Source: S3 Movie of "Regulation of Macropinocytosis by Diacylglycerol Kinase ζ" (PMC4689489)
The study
The authors compare wild type mouse embryonic fibroblasts with fibroblasts lacking DGKζ, an enzyme that converts diacylglycerol to phosphatidic acid. They stimulate the cells with platelet-derived growth factor (PDGF) and film membrane ruffles (sheet-like extensions of the plasma membrane) and macropinosomes (large fluid-filled vesicles, which the authors score as circular, phase-bright organelles).

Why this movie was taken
It shows the DGKζ-null cells; a companion movie shows wild type cells. Immortalized DGKζ-null fibroblasts were serum-starved for 24 h, stimulated with PDGF (50 ng/ml in the caption; the methods give 25 ng/ml) and filmed immediately. Single panel, transmitted-light phase contrast, no fluorescent marker. Images every 10 s for 30 min; the printed clock runs from 00:00:00 to 00:30:00. The caption gives the scale bar as 10 µm, but the field is wide and holds many cells, so that value is uncertain.

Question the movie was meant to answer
How do the edges and surfaces of fibroblasts without DGKζ behave during the 30 min after PDGF is added, and do phase-bright vesicles form?

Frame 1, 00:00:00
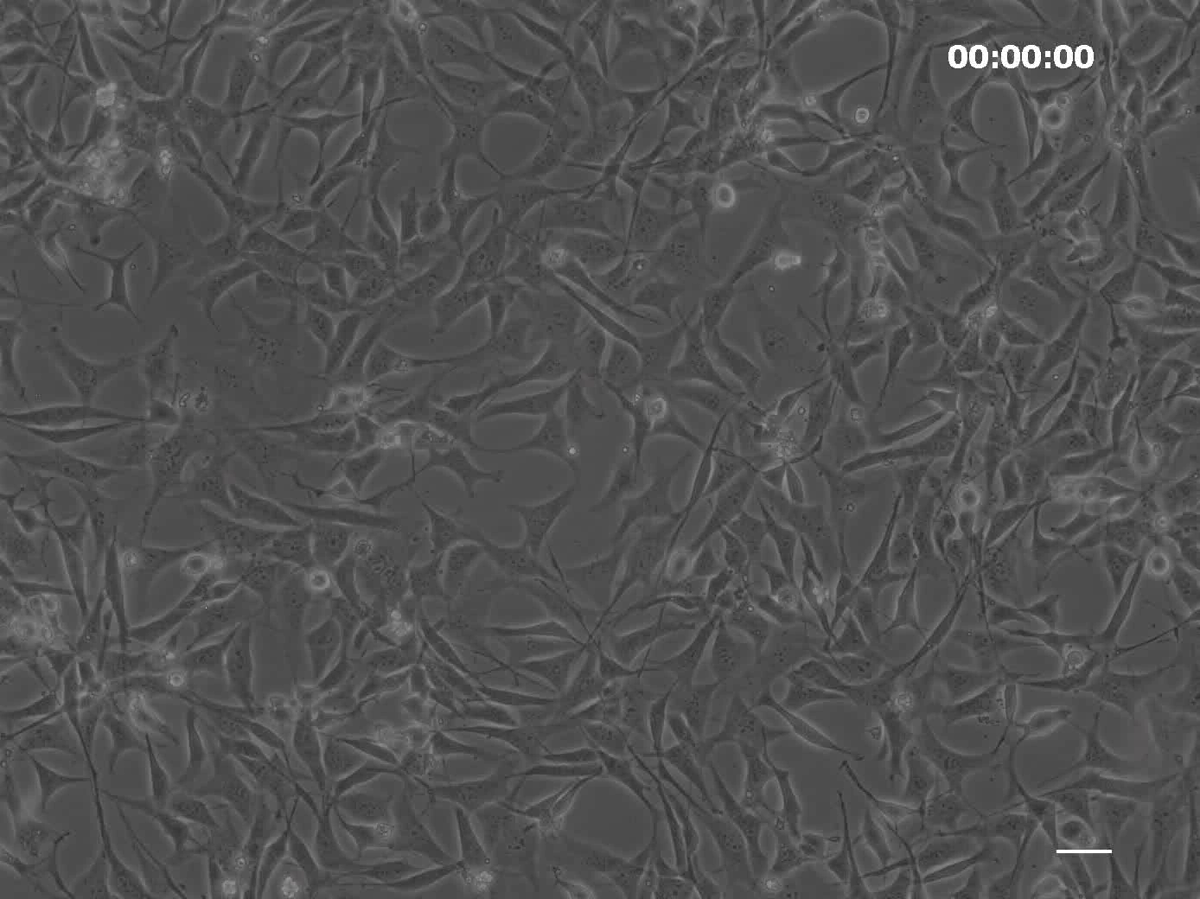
These fibroblasts are at the start of their PDGF response, still in the quiet form left by a day of serum starvation. Most are slender spindles or small stars with tapering processes. Many edges bow inward between attachment points, as expected where contractile actin is under tension and little lamellipodium is pushing outward. They form a crowded network around open gaps, the free space into which margins could spread. I see no clear broad ruffles, though one frame cannot show motion.

In fibroblasts generally, PDGF receptors activate PI3-kinase and Rac, which drives branched actin assembly through Arp2/3. The membrane rises into ruffles at edges or on the dorsal surface, and some fold over and seal, trapping fluid in macropinosomes. Receptor signalling through PLCγ also produces diacylglycerol. DGKζ normally converts some of it to phosphatidic acid, which in other work activates PAK1 and helps release Rac from RhoGDI. Without DGKζ, Rac activation, and therefore ruffling and fluid uptake, may be weakened, though other DGKs and phospholipase D still supply phosphatidic acid.

The cell bodies hold mostly small dark granules and no convincing large phase-bright vesicles. The scattered bright spheres and clumps are probably rounded, loosely attached or dying cells, perhaps some mitotic, and should not be counted as macropinosomes.

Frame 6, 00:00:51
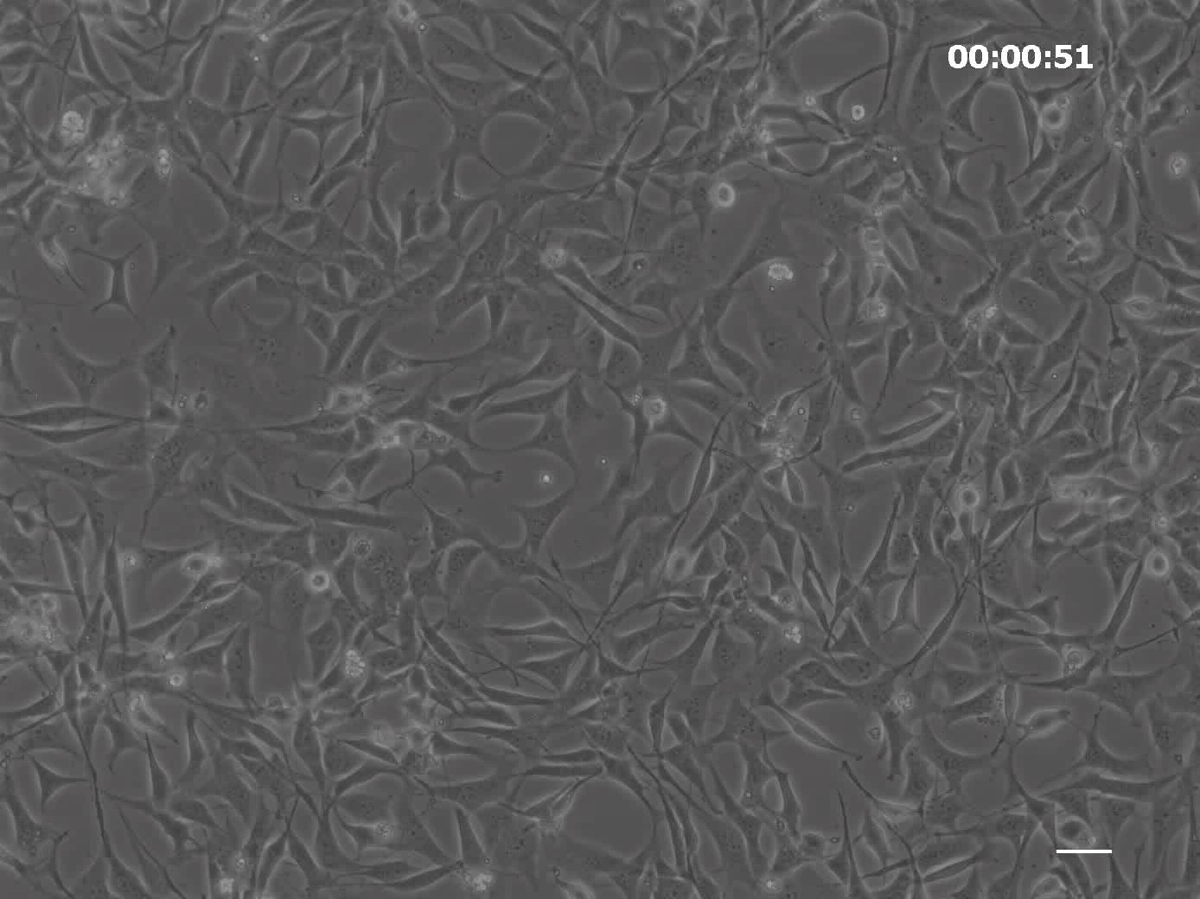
The attached fibroblasts have not visibly changed shape in the first 51 seconds. The spindles and stars keep their tapering processes, and their margins still bow inward around the same gaps, so neither contractile tension nor protrusion has shifted enough to move an edge at this resolution. No ruffles or new phase-bright vesicles are evident.

Silence here does not mean that signalling is silent. In other fibroblasts, PDGF receptors are phosphorylated and PI3-kinase lipids rise within about a minute, while broad ruffles generally take minutes to build. This lag therefore cannot yet be blamed on the loss of DGKζ.

What does move are several bright round bodies and small clumps, which slide over the stationary cells in roughly the same direction. That shared course suggests passive drift in medium probably still settling after PDGF was added, and supports calling these loose or dying cells and debris. Other bright spheres stay put, so they are probably still-attached rounded cells.

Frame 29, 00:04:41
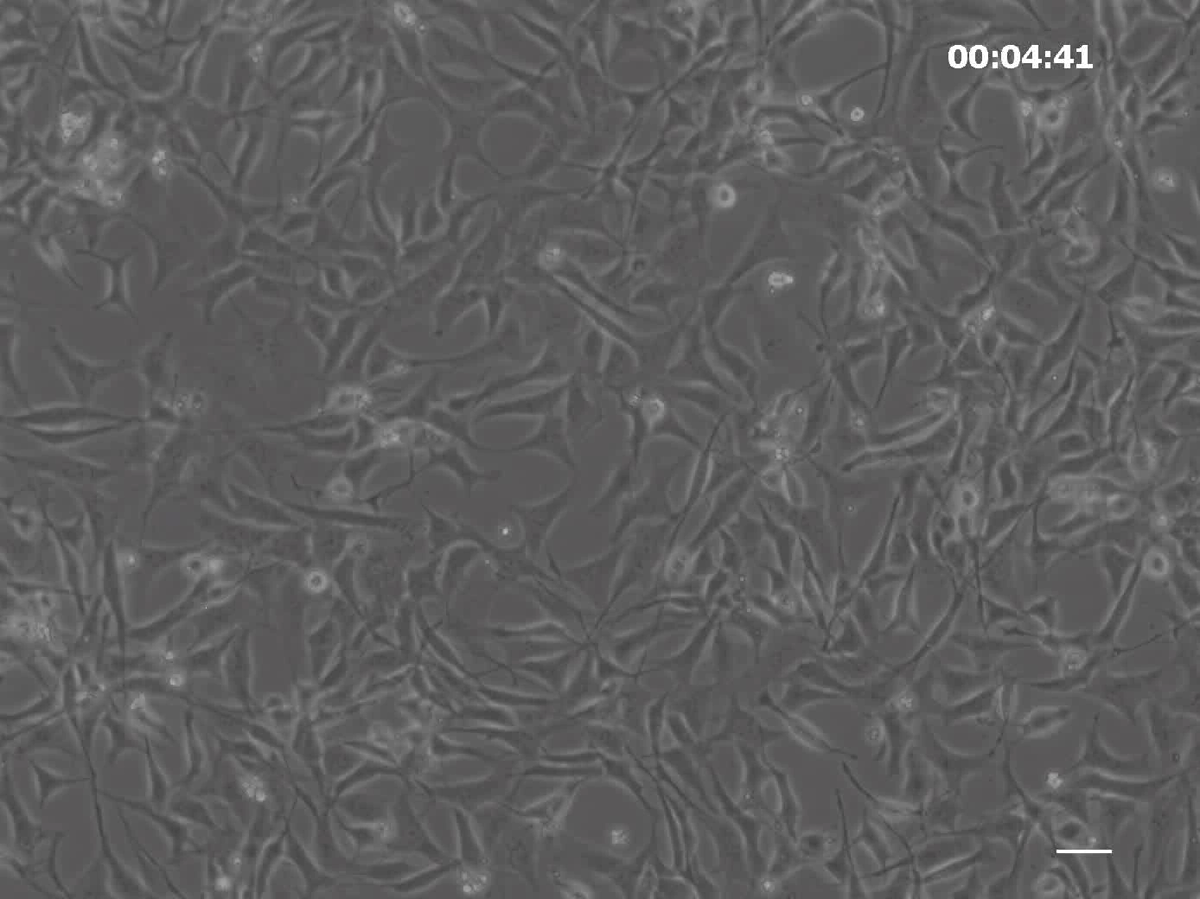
The DGKζ-null fibroblasts still show no clear ruffling nearly five minutes into PDGF. Most spindles and stars keep their tapering processes and inward-bowed margins, and the gaps between them have not filled in, so branched actin assembly is not overcoming contractile tension at these edges on a visible scale. In the wild type companion, filmed at nearly the same magnification, many cells already carry dark, moving ruffles by about three minutes. The quiet here therefore fits weakened Rac release, although these cells are also more crowded.

Focus softens steadily through this interval, blurring the cytoplasmic granules, so small dorsal ruffles or early macropinosomes could be missed. One cell beside a gap has a vague darkening that I cannot resolve into a fold. I see no convincing new phase-bright vesicles.

Bright clumps keep sliding across the stationary cells in a shared direction, some by several scale-bar lengths. This is much faster than fibroblasts crawl, which strengthens the case for loose cells or debris carried by the medium.

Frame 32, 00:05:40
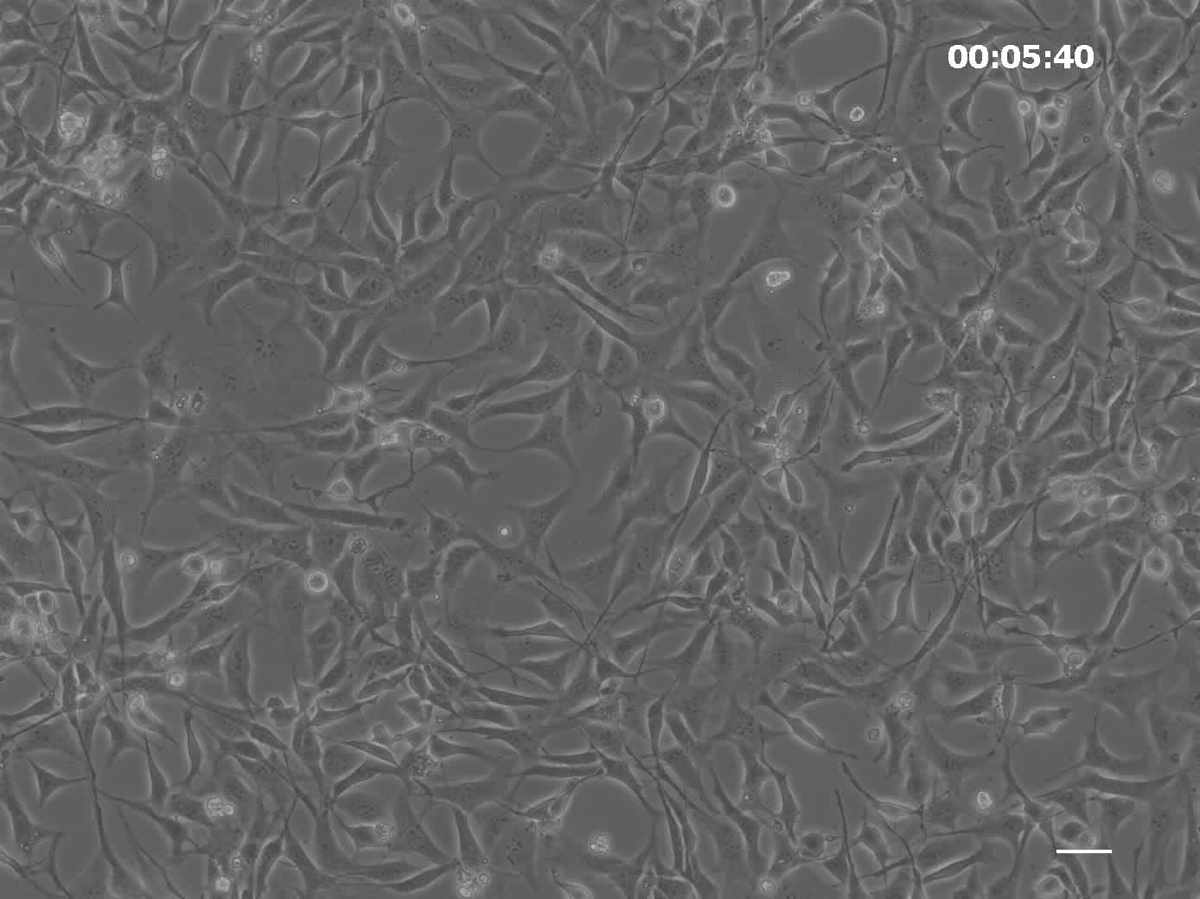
A few DGKζ-null fibroblasts are probably ruffling after all, and the return of sharp focus at 5:30 makes it visible. One spindle beside a gap carries fine, phase-dark folds over its body that change shape between 5:30 and 5:40, as expected of membrane raised by actin. A second cell, at the edge of the central gap, holds a compact dark mass, and the tip of one thin process has a small frilled edge. These folds span only a fraction of a cell, whereas wild type ruffles in the companion movie often cross much of one. I cannot tell when they began, because the preceding minutes were blurred.

Most other cells keep their starved form, with tapering processes, inward-bowed margins and no broad ruffle or spreading lamellipodium. A local, weak response in a few cells fits reduced rather than absent Rac activation, since phospholipase D and other DGKs can still make phosphatidic acid.

Dark spots also stand out in many cell bodies. They sharpen along with the whole field and do not change shape, so they are probably nucleoli, lysosomes or other granules already present. A few bright clumps still drift over stationary cells, carried by the medium.

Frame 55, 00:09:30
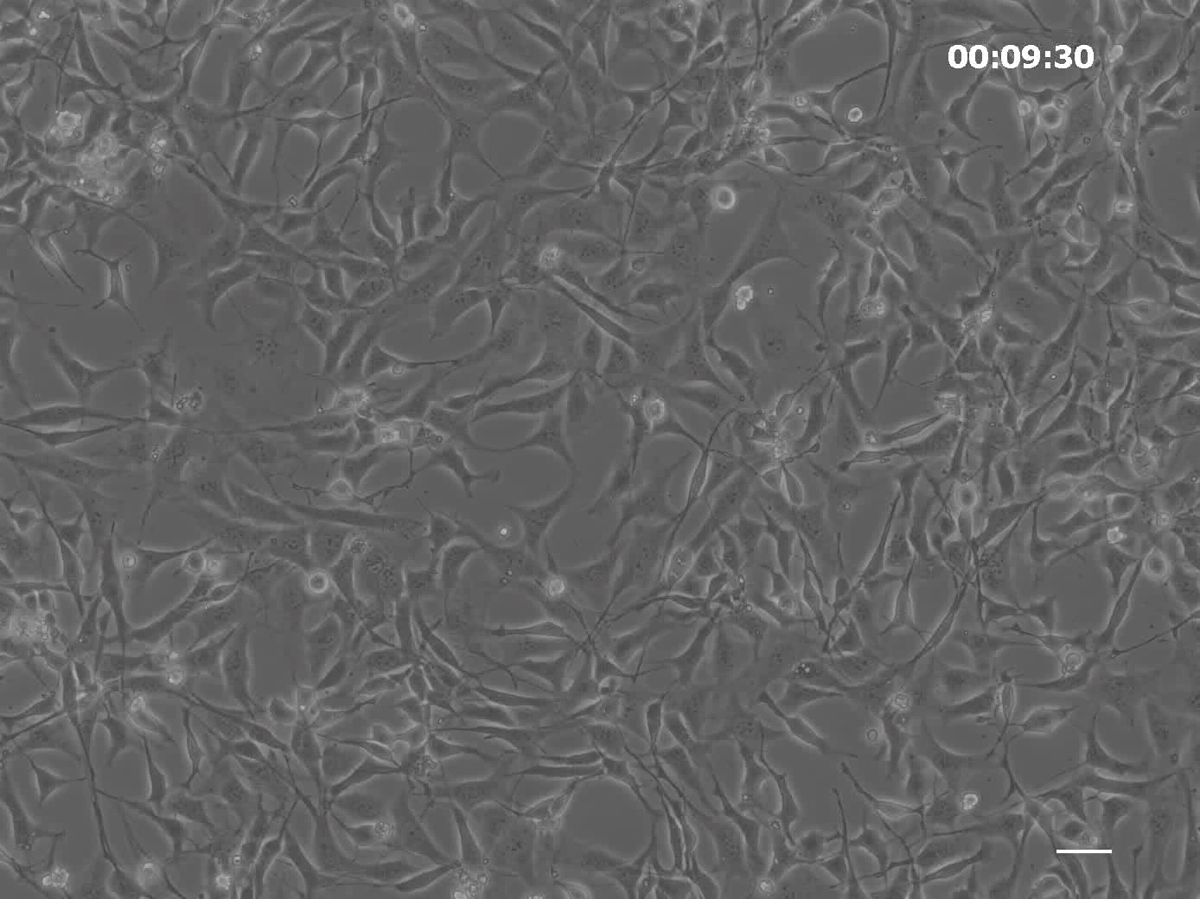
At least two DGKζ-null fibroblasts now probably complete macropinocytosis. In the spindle beside a gap, the dark folds seen at 5:40 keep changing shape until about 7:00, then draw together into a compact dark cluster by about 7:40. Small bodies within it turn phase-bright from about 8:20, and several dark-rimmed ones stand out by 9:30. That order, from fold to contraction to bright vesicle, is the one expected when ruffles close and trap fluid, and wild type cells in the companion movie go through it too. In other mouse fibroblasts, phase-dark ruffles form within minutes and contract into macropinocytic vesicles (PMC7653911).

A second cell, by the central gap, gains one bright spot beside its dark mass by about 6:20 and another by about 9 minutes. The frilled tip of a thin process instead collapses to a dark knob by 7:00, leaving no vesicle, so not every fold seals. Most other cells still show no ruffle, so losing DGKζ probably makes this route rare or weak here rather than impossible.

Loose bodies keep drifting over the layer. Two slide in, then hold position by about 7 to 8 minutes, probably snagging on attached cells.

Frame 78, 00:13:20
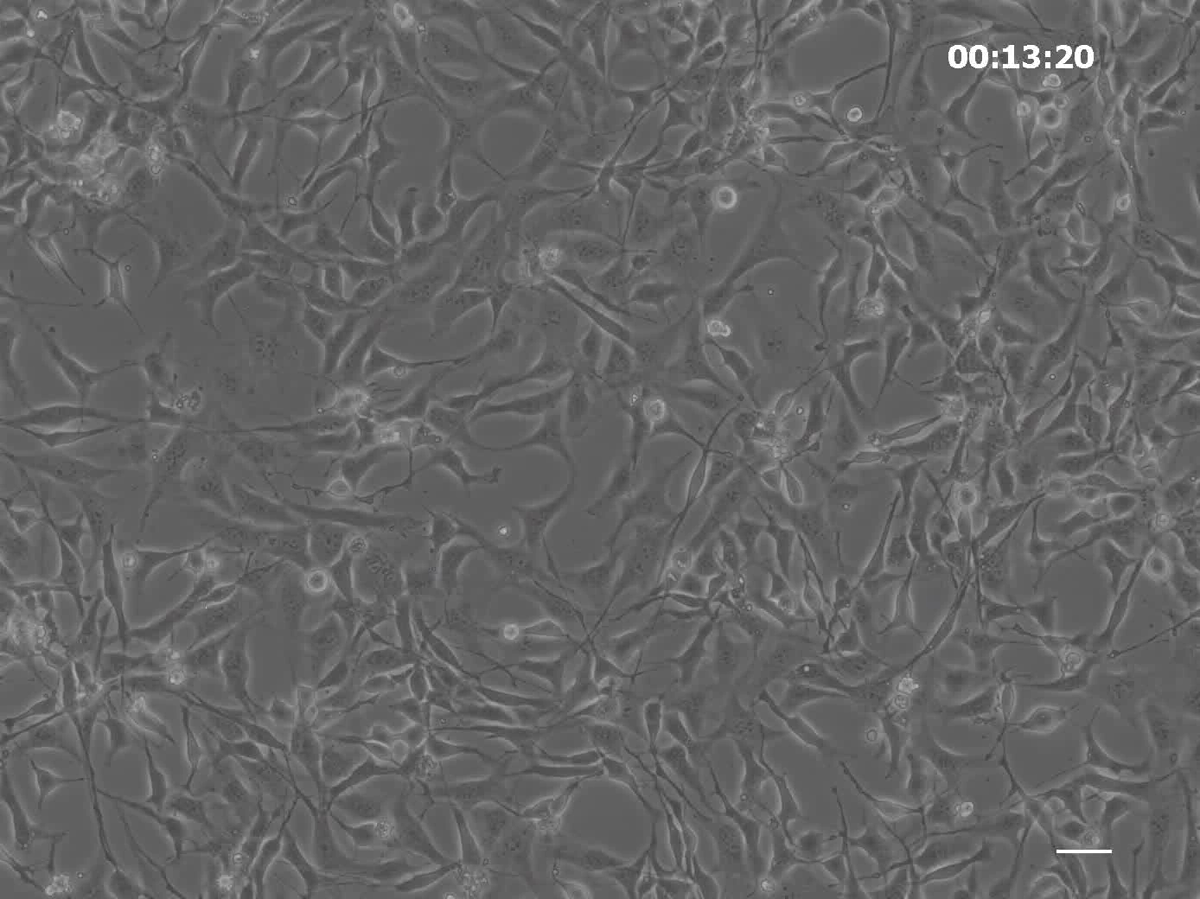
The probable macropinosomes in the spindle beside the gap merge. Two bright bodies dominate the cluster at about 10 minutes, move together, and are one round phase-bright vesicle by about 12:40, while the surrounding dark folds have gone. Homotypic fusion is usual for macropinosomes in other cells, and no new folds appear there, so this burst of uptake seems finished. Most of the layer still shows no ruffle.

Two other cells change shape for different reasons. From about 11:00 a flat cell beside an already rounded one draws in and becomes dark and knobbly, with small bleb-like bulges, so contraction is probably outrunning its adhesion. A plump, haloed cell with two bar-like structures inside starts to pinch between them by 13:20. This is probably a dividing cell, with the bars as its separated chromosomes.

Loose bodies still drift. One clump crosses more than four scale-bar lengths of cells, while a paired body turns as it slides more slowly. A bright sphere holds still until about 10:50, slips a short way, then stops by about 12:00. This stop-and-go motion suggests weak, temporary adhesion.

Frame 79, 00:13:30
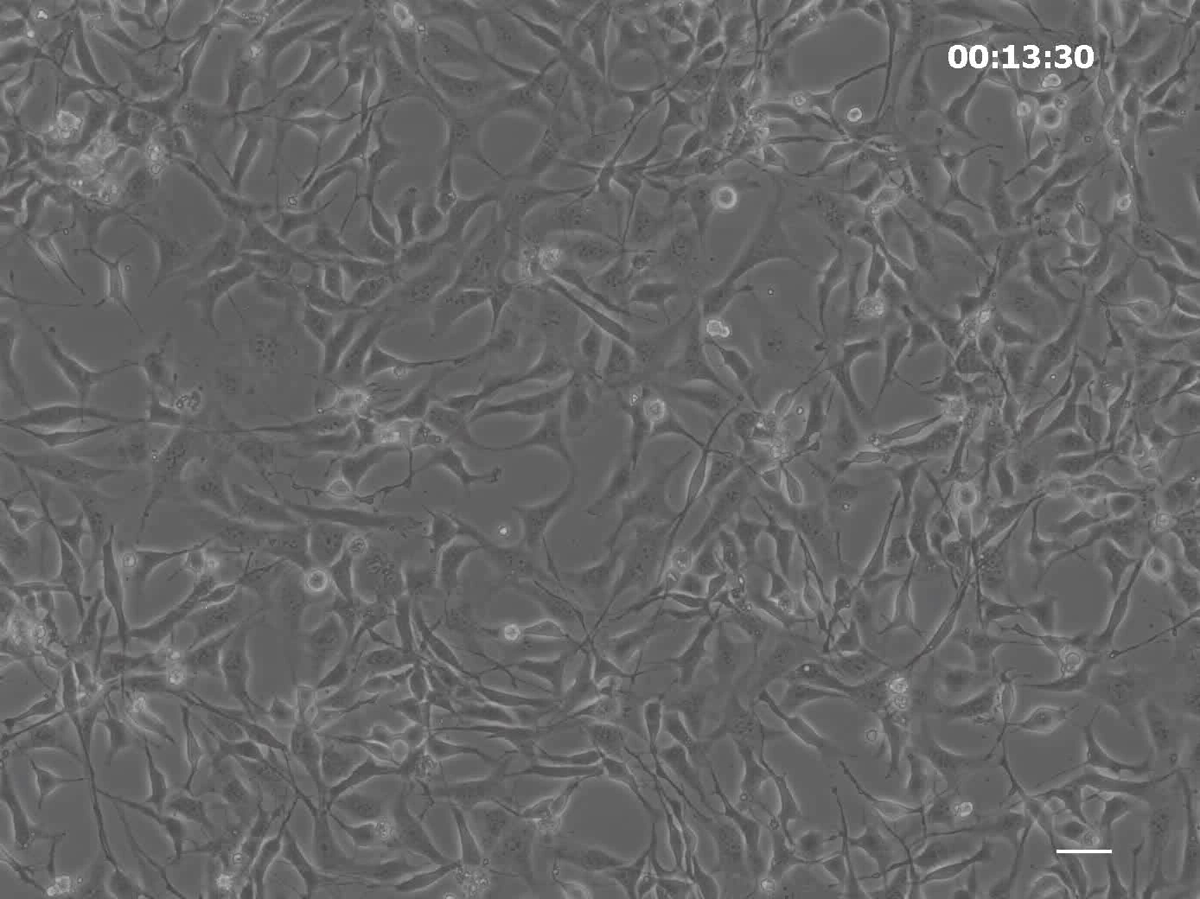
The attached DGKζ-null fibroblasts do not visibly change over these 10 seconds. Their spindles, tapering processes and inward-bowed margins match from one frame to the next, with no new ruffle or phase-bright vesicle. In other fibroblasts, an active ruffle can shift noticeably in 10 seconds, so this adds a little to the case that edges are quiet. It is too short an interval to say whether Rac activation is limiting.

The clearest change is in a bright, granular clump lying over a cell beside an open gap. It slips sideways by a small fraction of the scale bar and takes on a more compact outline, while the ringed body just below it and the underlying cell stay put. The clump is therefore probably a loose dying cell or debris rolling over the layer. Its changing outline could resemble membrane activity, but moving independently of the cell beneath argues against a dorsal ruffle or a macropinosome.

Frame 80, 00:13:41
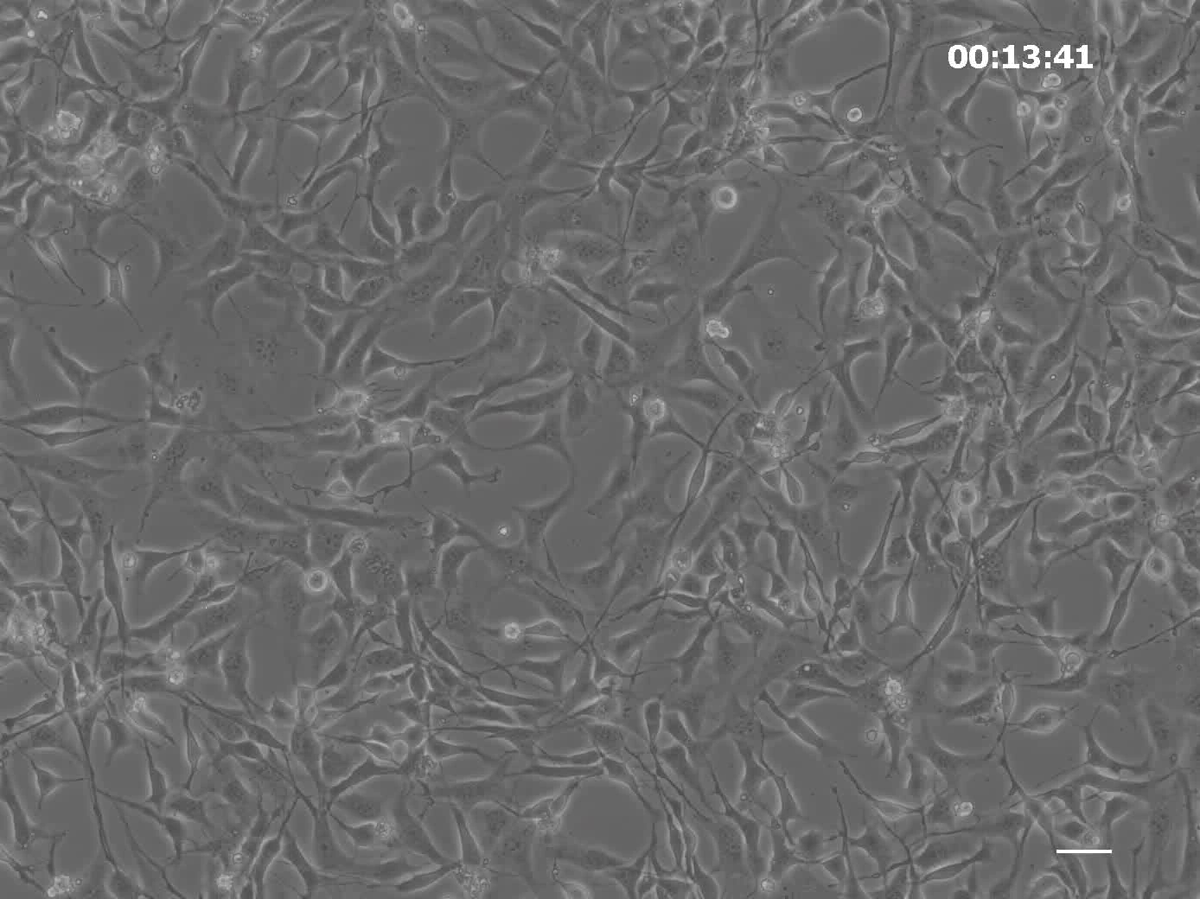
The attached DGKζ-null fibroblasts again hold their shape over these 10 seconds. Around the large open gap, their thin processes and inward-bowed margins match between frames, so contraction and protrusion produce no net edge movement that I can resolve. The dark-rimmed bodies clustered in or on a cell beside this gap also keep their arrangement, giving no sign of vesicles forming, fusing or growing there.

One bright, compact cell nearby has fine spikes radiating from it, and these do not change either. They are probably retraction fibres, thin membrane tethers left where a cell has drawn in, rather than ruffles, although I did not see that retraction happen.

The loose granular clump noted at 13:30 slips slightly further in the same direction over stationary cells, which fits passive, weakly attached material. Another bright body in the central cell layer loses its compact outline, probably by rolling or shifting, since the cells around it stay still.

